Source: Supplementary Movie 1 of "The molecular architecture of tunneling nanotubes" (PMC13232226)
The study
The authors examine tunneling nanotubes (TNTs), thin membrane bridges suspended between two cells, using live-cell imaging of cultured cells and cryo-electron tomography, to learn what they contain and what may move in them.

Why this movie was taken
It is part of the survey of TNTs that form without induction, here in primary mouse fibroblasts (called mouse embryonic fibroblasts in the caption; the methods describe fibroblasts from neonatal wild-type mouse skin). No viral kinase or drug is mentioned for these cells. They stably express the lysosomal protein cystinosin tagged with GFP (CTNS-GFP), delivered by lentivirus. The movie is a single panel in inverted grey, so darker means more signal; the channel is not labelled but is presumably CTNS-GFP, marking lysosomes. No actin or membrane channel is shown, so the bridges themselves are not stained in this view. Spinning-disk confocal, live, 37 °C. The printed clock runs from 00:00 to 20:00, read as minutes:seconds, over 401 frames (about 3 s apart). Scale bar 10 µm.

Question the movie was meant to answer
Do lysosomes move within the thin bridges between cells, and if so, how?

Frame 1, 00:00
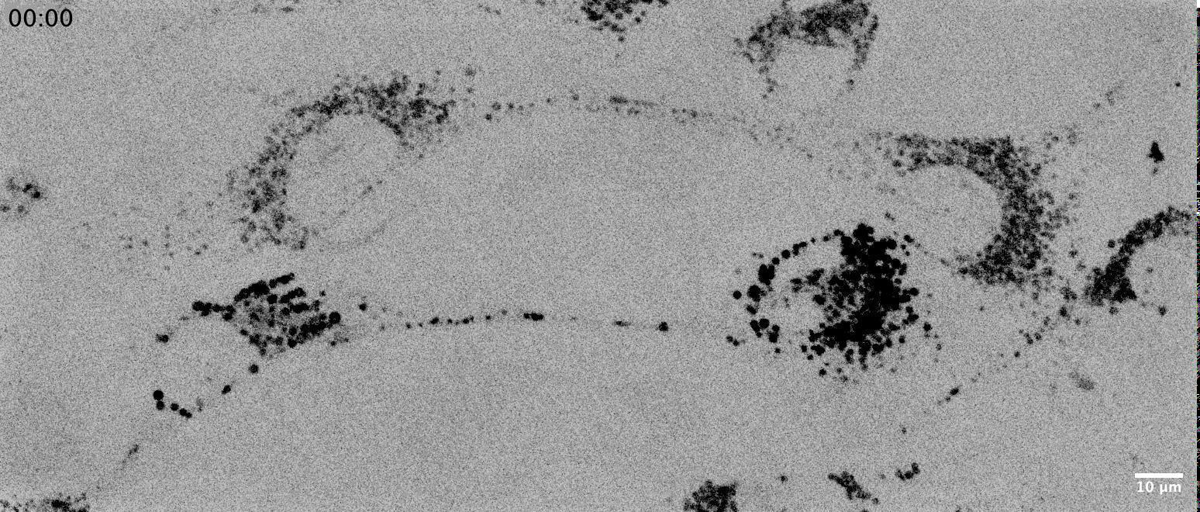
These fibroblasts carry CTNS-GFP on their lysosomes: cystinosin sits in the lysosomal membrane and exports cystine made by protein breakdown. In fibroblasts generally, dynein gathers lysosomes along microtubules toward the cell centre, while kinesins carry them outward. Tunneling nanotubes are usually actin-rich and some also contain microtubules, so cargo could be pulled by myosins or by microtubule motors. The movie tests whether lysosomes enter such bridges, and whether they run, pause, reverse or reach the other cell.

At the start, most lysosomes are massed beside nuclei, which appear as unlabelled ovals, the usual perinuclear reserve. The cells differ in their reporter load: the lower pair have intensely labelled, often large lysosomes, while the upper pair have fainter, finer ones, probably reflecting uneven lentiviral expression, though lysosomal swelling could contribute.

Lysosomes also lie outside these reserves. A nearly straight single file spans roughly 75 µm between the lower two cells, and a fainter, gently curved one links the upper two. This spacing suggests confinement in narrow processes, but with no membrane or actin label, I cannot tell a suspended, open-ended nanotube from a thin extension of one cell. One frame cannot show direction or transfer either; the files are the places to watch.

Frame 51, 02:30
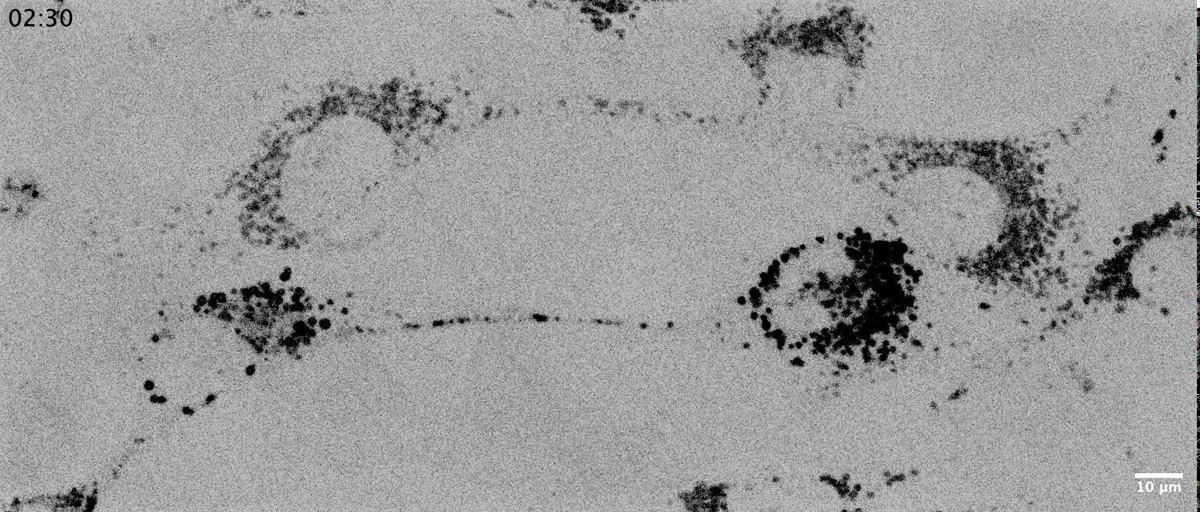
Lysosomes in the lower file move one by one, without any clear net flow toward either cell. The clearest run leaves the end group nearest the right cell at about 01:03, covers some 11 µm toward that cell by 01:48 (roughly 0.25 µm/s) and then parks. A fainter group near the same end drifts 2–3 µm the other way. The prominent lysosome, or tight pair, near the middle stays within a micrometre or two of its place, while neighbours on the left cell's side draw into a denser row. Such independent running, stalling and backing suits motors on each lysosome, with pauses, tethering or crowding, because bulk flow or stretching of the process would carry them together. The upper file also rearranges, too faintly to track.

Outside the files, a strongly labelled lysosome leaves the lower right cell's mass at about 01:45. By 01:48 an equally intense one sits about 13 µm out and stays nearby until 02:30. If it is the same lysosome, it moved about 8 µm in 3 s, fast even for a kinesin, so the match is only probable. Both lower cells keep their perinuclear reserves, with only local reshuffling.

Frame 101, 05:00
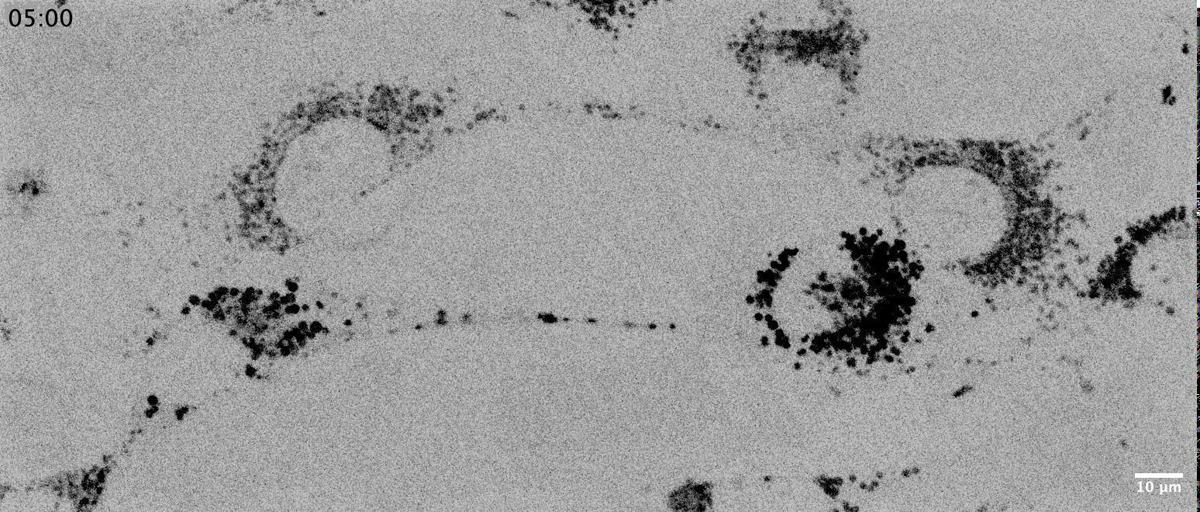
Lysosomes now pass from one part of the lower file to another. One, or a tight pair, leaves the dense row on the left cell's side at about 03:15, runs roughly 14 µm at 0.2 µm/s and joins the prominent central group by 04:30. The central group itself drifts only about 2 µm toward the right cell, so it was caught up by a moving lysosome rather than carried along with it, which favours individual motors over sliding of the whole process. The donor row thins accordingly.

Nearer the right cell, the lysosome that had parked restarts at about 03:00 and comes within about 4 µm of that cell's large lysosomes by 03:20, where it becomes too faint to follow in. A second faint one makes the same approach. The rest of the file still stops about 15 µm short.

The lower right cell rearranges its own reserve: large lysosomes along one side of the nucleus leave a gap by 04:36, gathering on either side. Dynein-driven clustering is possible, though movement out of the focal plane would look similar.

Beyond the right-hand cells, a lysosome cluster barely moves until 03:45, then advances roughly 7 µm by 05:00, about 0.1 µm/s. Pausing motors or movement of the whole process could explain it.

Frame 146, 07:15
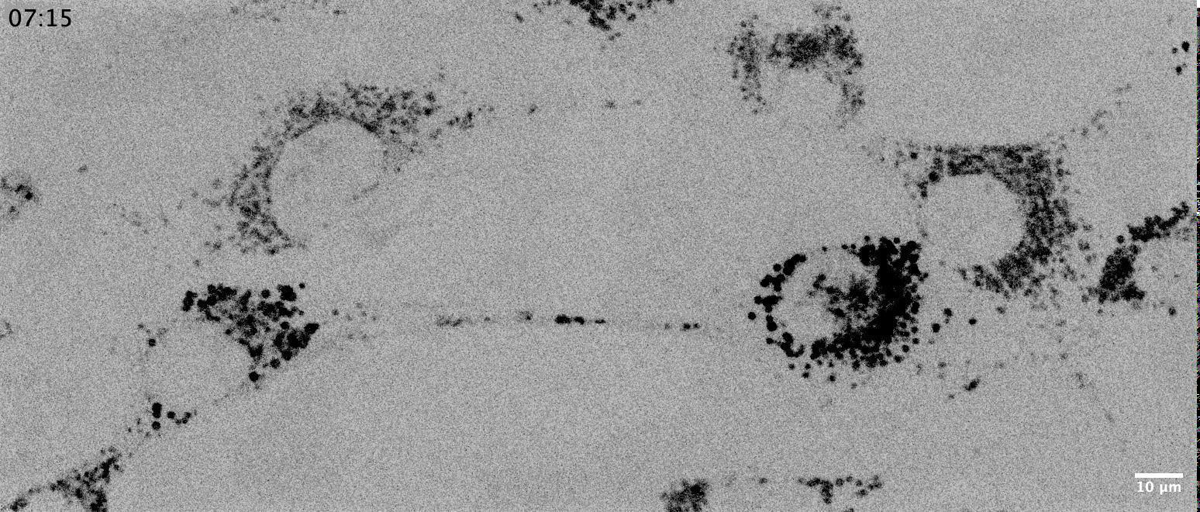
The link between the upper cells breaks and its right-hand part recoils into the upper right cell. Between 06:42 and 06:45 lysosomes along that part begin shifting together toward the right cell. The trailing lysosomes then jump about 14 µm by 06:48, 9 µm more by 06:51 and 4 µm more by 06:54. Nearly 5 µm/s, slowing within seconds and shared by the whole strand, this is far too fast for motor transport and fits a process under tension letting go. In HEK293 cells nanotubes are elastic and break when overloaded (PMC9551289). The right cell's nucleus, creeping before, speeds up just afterwards, for about 3 µm over the interval. Some 30 s before the break, lysosomes there formed a continuous line about 7 µm long, perhaps a drawn-out tubule.

The row nearest the left cell does not recoil. It had lain about 2 µm beside the end of the lost strand, so two overlapping processes, rather than one continuous tube, probably made this link.

In the lower file several lysosomes run from the left-hand row toward the central group, one at about 0.3 µm/s near 06:50, and the central group splits in two. The left, central and right-end groups also drift about 4 µm or more toward the right cell, so some shared movement of the process is possible. The file ends roughly 13 µm short.

Beside the lower right cell, three intensely labelled lysosomes lie outside the perinuclear mass, probably carried outward by kinesin.

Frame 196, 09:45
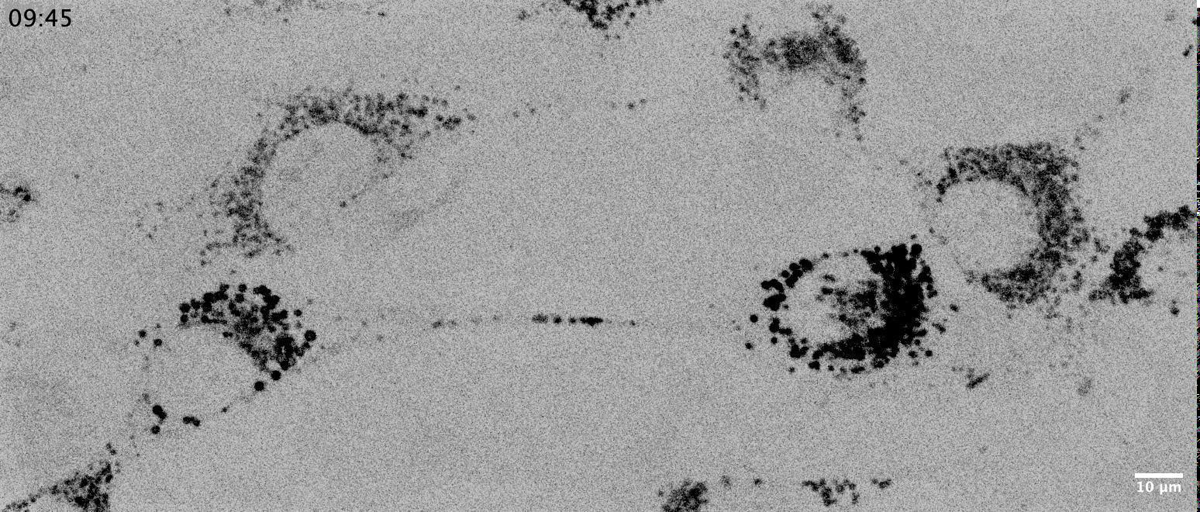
Lysosomes in the lower file now travel in both directions. The intensely labelled pair nearest the right cell sets off at 07:15, advances at about 0.3 µm/s and fans into two tracks near the cell. By about 08:06 its members are within a micrometre or two of the right cell's outermost large lysosomes, where they can no longer be told apart. Fainter lysosomes behind them reach about 9 µm from that rim by 08:33, then turn round. One runs roughly 16 µm back toward the left cell between 08:42 and 09:30, at about 0.3 µm/s. Such a reversal cannot be drift or stretching; it suits opposing motors on one cargo, or a switch of track.

The central row stays put and lengthens toward the left cell, from about 9 to 14 µm, because lysosomes from that side move up between 08:10 and 09:40 and queue behind it.

The outliers beside the lower right cell are joined by several others, then draw in to within a few micrometres of the mass by 09:45. Dynein-driven return would fit.

The upper right cell's nucleus shifts another 3 µm or so away from the lost link. The remaining row near the upper left cell persists, so that side has not visibly retracted.

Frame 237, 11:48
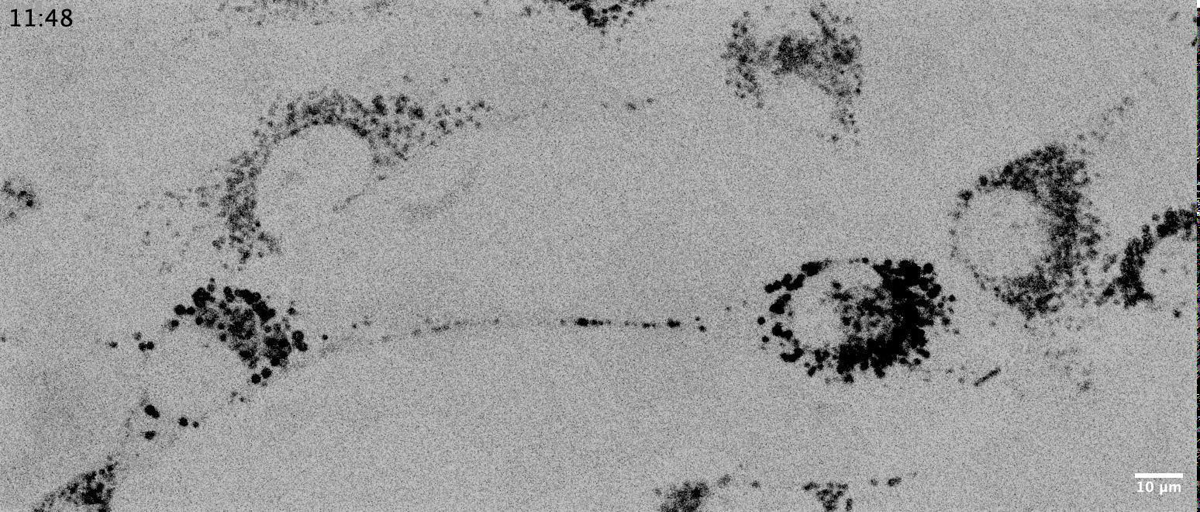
The lower file carries its central lysosomes toward the right cell while at least one lysosome comes the other way. The central row's trailing end advances about 9 µm in two minutes (roughly 0.08 µm/s) and its leading members go farther, so by 11:06 the row has broken into groups and by 11:48 it spans about 25 µm. Fainter lysosomes trail behind, still linking it to the left cell. The earlier stall was therefore temporary, and the queue behind it has released.

Meanwhile a lysosome beside the right cell's outermost large ones leaves after 10:03 and moves about 11 µm back along the file by 11:39, in steps separated by pauses, where it meets the advancing front. Opposite movements in the same stretch at the same time need independently driven lysosomes; drift or stretching of the process could add only a minor shared part. The strongly labelled front is still about 12 µm short of the right cell's outermost large lysosomes, and I see no delivery.

The upper right cell creeps only slightly until 11:27. Within about 10 s its lysosome arm toward the lost link then collapses inward, and by 11:48 the facing side of the nucleus has moved about 2 µm away. Such a step suggests an adhesion releasing under contractile tension, though adhesions are unlabelled.

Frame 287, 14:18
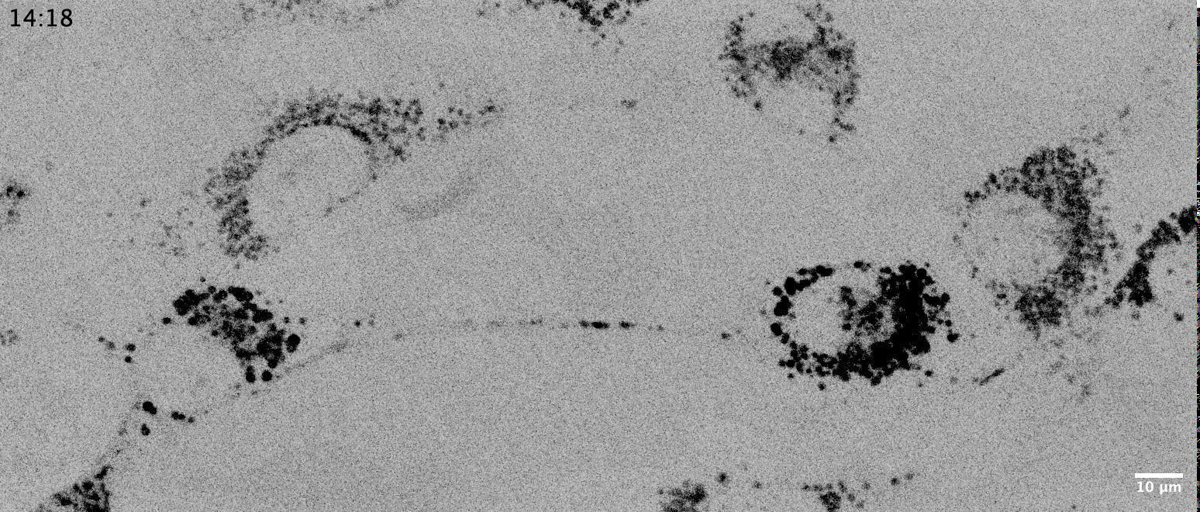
The leading lysosomes of the lower file reach the right cell's own lysosome mass, in runs short enough in step to follow. A tight pair pausing about 16 µm short separates at 12:24. One lysosome merges with the mass by about 12:54 and the other by about 13:03, after 12–13 µm at roughly 0.3–0.5 µm/s. They fan apart to about 5 µm on the way, so the narrow file must open there into a broader base. They have therefore entered either the right cell's cytoplasm or a wide process belonging to it, although this does not show that they came from the left cell.

Traffic is two-way. At 12:51 another lysosome near the same fork is heading back, and it covers about 13 µm to the stalled central group by 13:36 (0.3 µm/s). That central row does not follow the leaders: its trailing end stays within a micrometre or two and it is again a compact group of about 11 µm. Running, reversing and stalled lysosomes side by side fit individually moved or held cargo; tethering or crowding could cause the stall.

In the upper link, the remnant row thins to little more than one faint spot. The upper right cell shifts about 2 µm farther away by 13:12, then holds its position.

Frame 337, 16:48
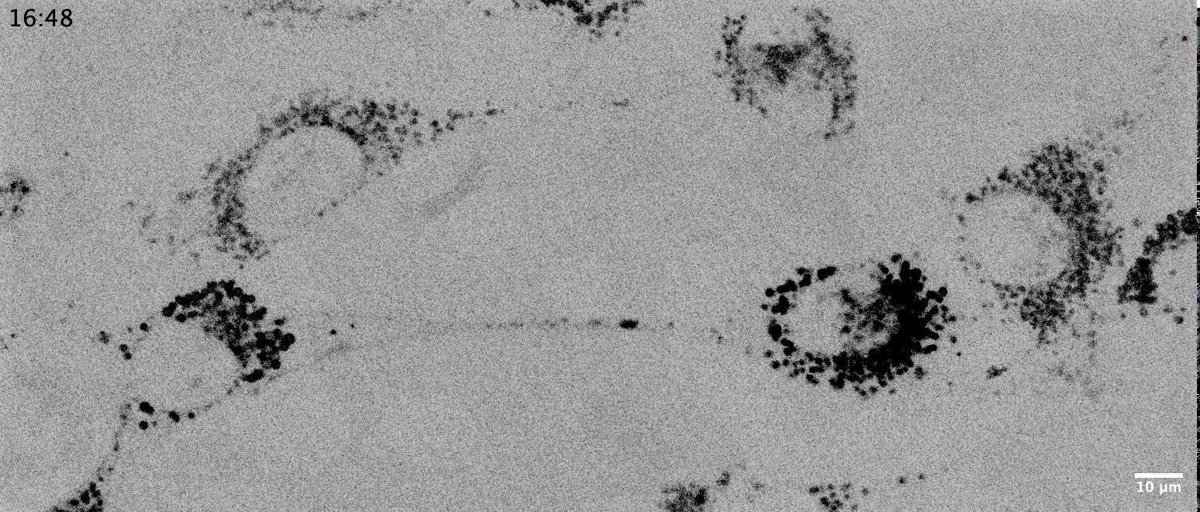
The compact central group in the lower file starts moving again, so its second stall was also temporary, and lysosomes ahead of it continue into the right cell's mass. One waiting about 9 µm from the rim at 14:39 runs in and merges by 15:27. From about 14:45 a leading pair separates from the central group and pauses some 8–9 µm ahead by 15:40. One lysosome then departs from it, moving about 9 µm between 15:42 and 16:09 (0.35 µm/s); a closely matching one reaches the rim along a lower branch by 16:30, though one step between them is ambiguous. Another of the leaders instead turns back at 15:57 and rejoins the core by 16:36, about 6 µm away. The core itself creeps, then advances about 5 µm between 15:57 and 16:48 (0.1 µm/s), leaving it 27 µm short. Neighbours that depart, reverse and creep at the same time suit intermittently engaged, probably opposing motors.

In the upper link, faint lysosomes reoccupy a line running about 27 µm from the left cell. Its thinning to one spot was therefore not loss of that process. Kinesin-driven entry or a return to focus could explain the refilling. The row still ends near the persistent spot, with no renewed link to the right cell.

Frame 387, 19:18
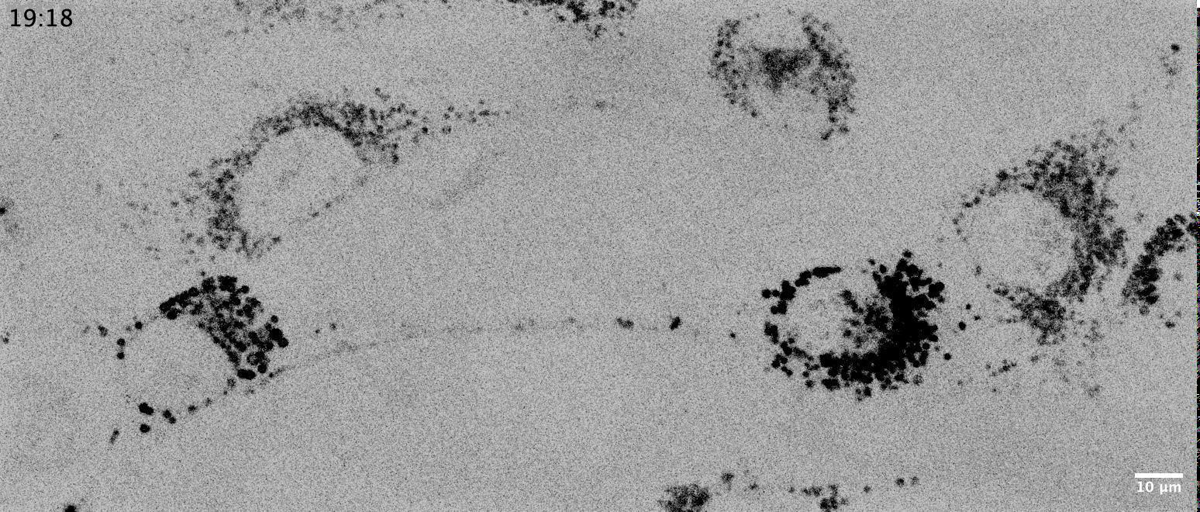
The stalled group in the lower file breaks up as lysosomes leave it singly. From 17:12 several detach and fan out toward the right cell, and by about 18:00 some have merged with its outermost lysosomes. The remaining core creeps only 1–3 µm until 18:03, then splits by 18:27. One strongly labelled lysosome runs ahead from 18:24, covering about 14 µm by 19:18 (0.25 µm/s) to lie roughly 7 µm from the right cell's rim. A more prominent one follows, about 9 µm ahead of the core's 16:48 position and 19 µm short, while a weaker cluster remains near that position. Meanwhile at least three lysosomes run 5–8 µm back toward the left cell between about 18:05 and 19:18. Bulk sliding cannot produce this pattern; intermittent, opposing motors can. The row behind becomes sparse, so the left cell is not visibly replenishing it.

A second file, below the lower left cell, fades and empties by 18:27 as the neighbouring lysosome cluster shrinks away, leaving one short remnant beside the left cell. Without any visible recoil, retraction, the neighbour's departure or focus loss could explain this.

The lower right cell sends a few intensely labelled lysosomes about 5 µm beyond its perinuclear mass, toward the fainter neighbour, probably by kinesin. With no visible cell boundary, this is not evidence of transfer.

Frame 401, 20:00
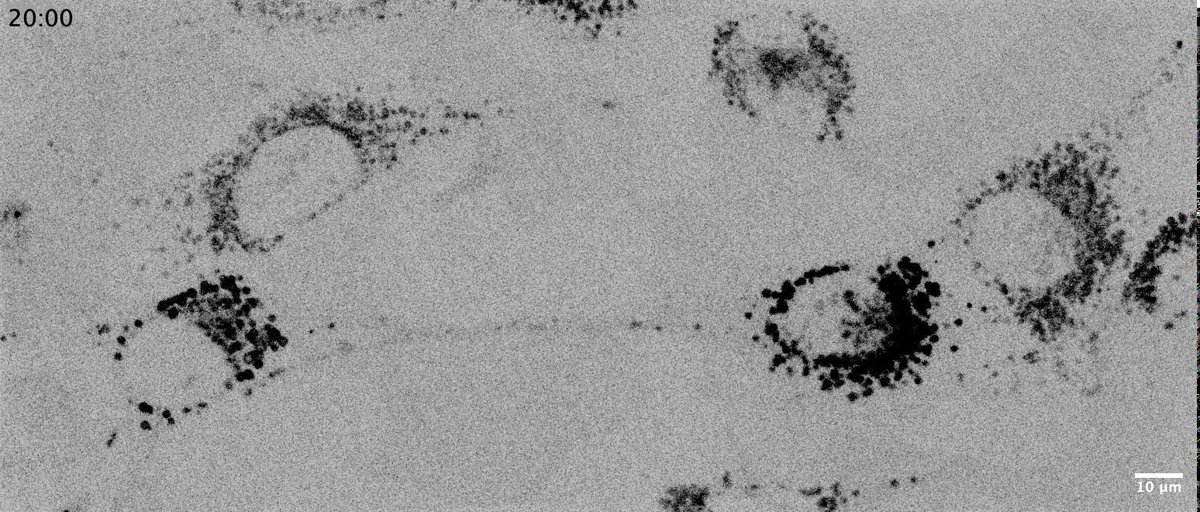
The leading lysosomes of the lower file run to the edge of the right cell's lysosome mass. The one farthest ahead merges with the rim by about 19:24. The prominent lysosome behind it proves to be two, about 3 µm apart by 19:24, which close up by 19:33 and separate again by 19:39, so each probably has its own motors. They cover about 15 µm in the half minute to 19:51 (roughly 0.45 µm/s) and then take different branches, about 4 µm apart, as the narrow file widens. At 20:00 both are still distinct: one has stopped about 4 µm from the right cell's large lysosomes, and the other is within about 2 µm of them. The weaker cluster behind advances only 2–3 µm and other lysosomes farther back drift toward the left cell, again arguing against bulk sliding.

These speeds fit microtubule motors, though myosin V can approach them. Dynein returning lysosomes along the right cell's own process would look the same as kinesin-driven delivery from the left cell. Lysosomes therefore enter the region around the right cell's reserve, but without a membrane label or a way to tell one cell's lysosomes from the other's, transfer between cells is not established. The upper link remains unrestored.

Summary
These fibroblasts hold most CTNS-GFP lysosomes beside the nucleus, while others travel singly or in small groups along narrow tracks between cells. At 00:00 a lysosome file spans each of two cell pairs. In the lower file, individual lysosomes run at about 0.2–0.5 µm/s, pause and sometimes reverse, with a strong bias toward the right cell. One leaves the left-hand row and joins the central group by 04:30; another turns near the right cell and runs 16 µm back by 09:30. The central group advances in bouts, spreading by 11:48, stalling until about 15:00 and breaking up by 18:27, some 20 µm of progress by 16:48 if it is the same group. Leaders reach the right cell's lysosome mass near 08:06, 13:00, 15:27, 18:00 and 19:24. Independently engaged motors, with tethering or crowding during stalls, probably explain this.

The upper link broke between 06:42 and 06:54: its right-hand part recoiled nearly 30 µm into the right cell within about 12 s. The left-hand row stayed, later thinned and partly refilled, but the connection never visibly returned.

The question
The movie answers the question partly. Lysosomes clearly move within a narrow intercellular track, individually, stop-and-go and in both directions. Runs of about 5 µm or more go toward the right cell several times as often as toward the left. Neighbours that run, stall and reverse side by side favour individual motor-driven transport over bulk flow or sliding, although the process may drift a few micrometres as a whole. Lysosomes generally use dynein inward and kinesins outward along microtubules (PMC9452499), which fits the speeds and reversals here.

Leaders can be followed to the right cell's lysosome mass, most clearly from 12:24 to 13:03, fanning apart as the narrow file widens. This does not prove transfer: if the track were the right cell's own process, dynein would bring its own lysosomes home along the same path. The movie does not show which motors or filaments are used, whether the track is a suspended TNT, or whether it is open at both ends.

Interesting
1. *The lower file persists as the cells' reserves separate.* The left reserve's facing edge retreats about 11 µm and the right one's about 3 µm, together roughly 0.7 µm/min, while transport continues. In HEK293 cells, nanotubes stretched faster than about 0.5 µm/min tended to break within minutes (PMC9551289). I am confident of the separation, less so that the narrow part itself lengthens. A membrane dye with tension or laser-cutting measurements could test it.

2. *The upper link snaps.* Jumps of about 14, 9 and 4 µm in successive 3 s steps are far too fast for motors and look like elastic recoil. The left-hand row, which lay just beside the lost strand, did not move, so two overlapping processes may have made this link. I am confident of the recoil, less so of the overlap. Membrane and actin imaging in three dimensions, with and without myosin II inhibition, would show what failed and what supplied the tension.

3. *Large lysosomes sit toward the rim of the lower cells' reserves, with smaller ones inside (00:00 to 20:00).* Size might affect motor engagement, or large ones may be excluded by crowding near the centrosome. The pattern is fairly clear, though overexpression of CTNS-GFP could cause the enlargement. Endogenously tagged CTNS, a centrosome marker and dynein inhibition would test this.

